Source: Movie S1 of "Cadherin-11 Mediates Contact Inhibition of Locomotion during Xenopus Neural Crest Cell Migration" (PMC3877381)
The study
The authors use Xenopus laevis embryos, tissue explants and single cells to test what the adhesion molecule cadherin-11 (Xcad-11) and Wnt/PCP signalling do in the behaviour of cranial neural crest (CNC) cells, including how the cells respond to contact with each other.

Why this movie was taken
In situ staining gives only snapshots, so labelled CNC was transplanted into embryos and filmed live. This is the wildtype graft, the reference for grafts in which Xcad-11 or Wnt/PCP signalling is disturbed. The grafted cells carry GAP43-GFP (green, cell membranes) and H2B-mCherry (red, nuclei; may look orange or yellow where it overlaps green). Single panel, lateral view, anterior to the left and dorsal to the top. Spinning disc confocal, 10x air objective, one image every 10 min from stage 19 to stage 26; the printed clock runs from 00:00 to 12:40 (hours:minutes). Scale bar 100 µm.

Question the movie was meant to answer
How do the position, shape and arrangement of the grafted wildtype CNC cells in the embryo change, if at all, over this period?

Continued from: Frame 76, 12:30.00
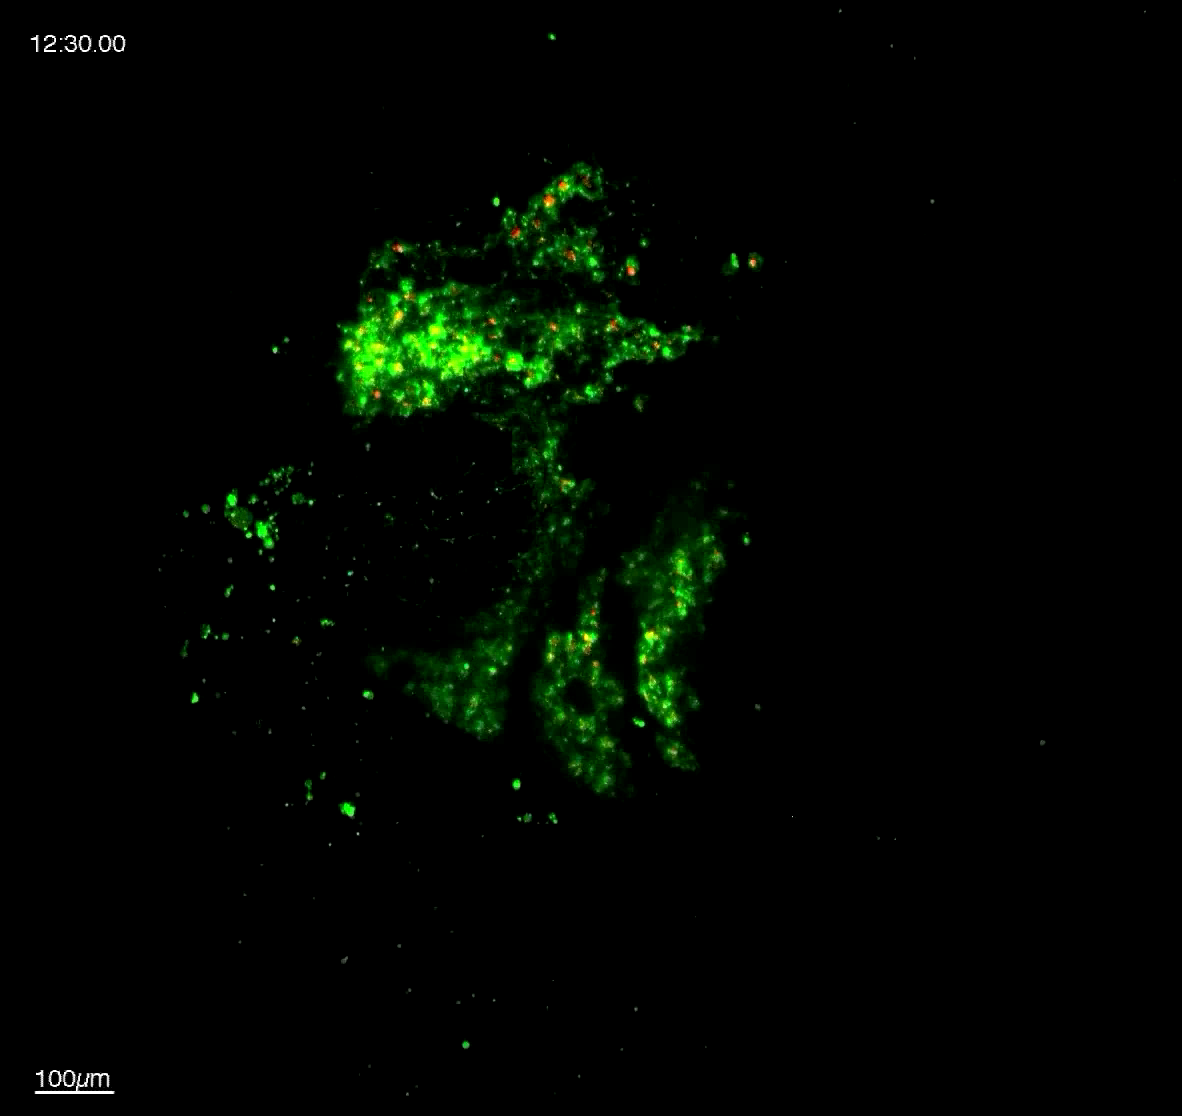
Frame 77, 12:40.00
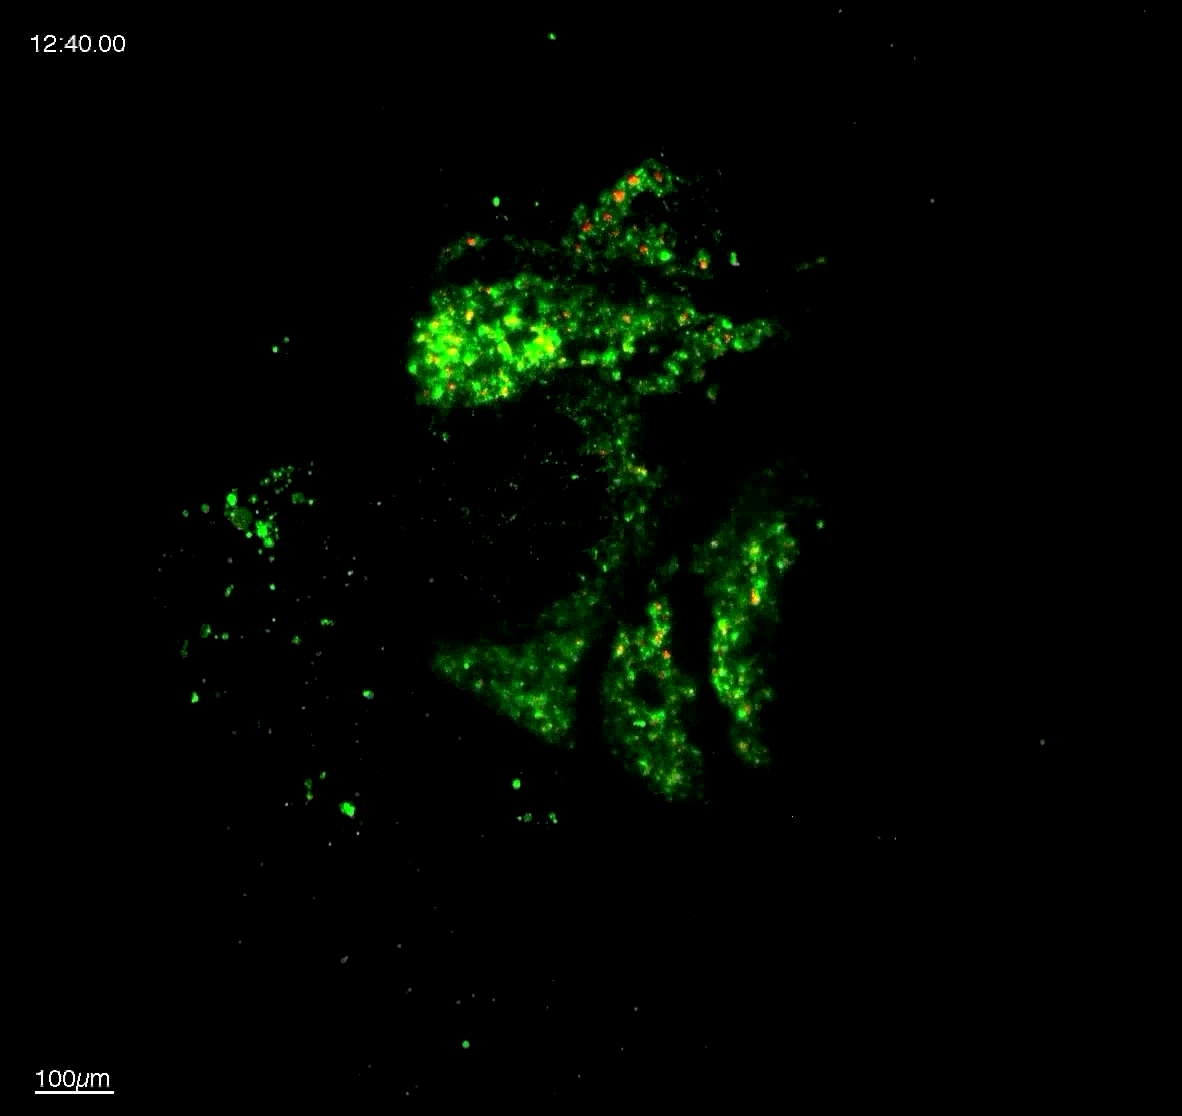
The embryo has slid posteriorly again, carrying the crest with it. The lobe, dorsal nucleated cells and all three ventral columns shift about 87-95 µm in 10 minutes while shed clumps stay put. The columns' ventral tips rise less than dorsal parts, so slight tilt is likelier than migration. Small gaps in the lobe and a better-filled ventral triangle also coincide with the slip, favouring refocusing. The second column's ring keeps its centre, supporting a real tissue core.

The cohesive graft thus ends as a dense dorsal lobe with three collective columns separated by persistent cell-poor corridors. The front one, rooted in the lobe and curving behind and beneath the presumptive eye, is probably mandibular crest. The other two both came from the single posterior cluster and may be hyoid and branchial, but without landmark labels these identities remain provisional.

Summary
Cranial neural crest leaves the neural border as a cohesive tissue and migrates ventrally in streams. From other work, adhesion, contact inhibition of locomotion and inhibitory cues shape those streams. Here, the stage 19 graft began as a dense anterior lobe and a separate posterior cluster. Ventral projections appeared by 01:10. The front one became a narrow file by 03:00, its tip advancing about 1.6 µm/min. By 04:40, two long columns flanked a cell-poor corridor, and the posterior crest was spreading backward from the lobe. The posterior column then broke in two: its ventral part forked, while its dorsal limb formed a third column by about 08:00 (clock garbled to 03:00), which descended further until 11:10. Between 10:00 and 11:50 the fork's posterior branch lost its visible link to the second column and came to lie at the third column's tip. The front stream, probably mandibular, curved behind the presumptive eye and spread beneath it as a ventral triangle. The next two may be hyoid and branchial; by 12:40 they had no visible connection to the dorsal cells. Most later bulk shifts, especially after 07:30 and 11:00, were embryo slips, shown by stationary shed cells.

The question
The wildtype crest moved ventrally and was rearranged from a compact graft into a dense dorsal lobe with three ventral columns. Its dorsoventral span roughly doubled, from about 415 µm at 00:00 to 820-830 µm at 12:40, a change that embryo slipping alone cannot produce. Frames 00:00, 04:40, about 08:00, 11:10 and 12:40 show this. The movie answers clearly for stream formation and collective arrangement, but only partly for shape and position: single-cell shapes are poorly resolved, slips and focus changes obscure later speeds, and stream identities lack landmark labels. It is one graft, and it cannot show what Xcad-11 or Wnt/PCP signalling contributes.

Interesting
1. The second column encloses a cell-poor centre, visible as a dim pocket by about 09:20 and clear by 12:30. It travels with the column and may be a mesodermal arch core. I am fairly confident it is real, but less sure of its identity. Confocal sections with a mesoderm label would test this.

2. Fine GAP43-GFP processes, and one nearly isolated cell, extend from the front stream's anterior flank from about 06:20 and later lie in the presumptive eye space. Slips carry them with the embryo, so they are inside it. Their origin favours crest protrusions, tethers or retraction fibres over unrelated debris, but they are too fine to classify. Sparse labelling at higher magnification with crest and neuronal markers could distinguish these.

3. The second and third columns come from one posterior cluster, lose their dorsal connection and seem to exchange a branch, while the front stream stays joined to the lobe. Crest cells may therefore be able to change streams late, but focus loss could hide a bridge. My confidence is moderate to low. Photoconverting the fork's posterior branch and tracking it in deeper stacks of a firmly mounted embryo would test it.

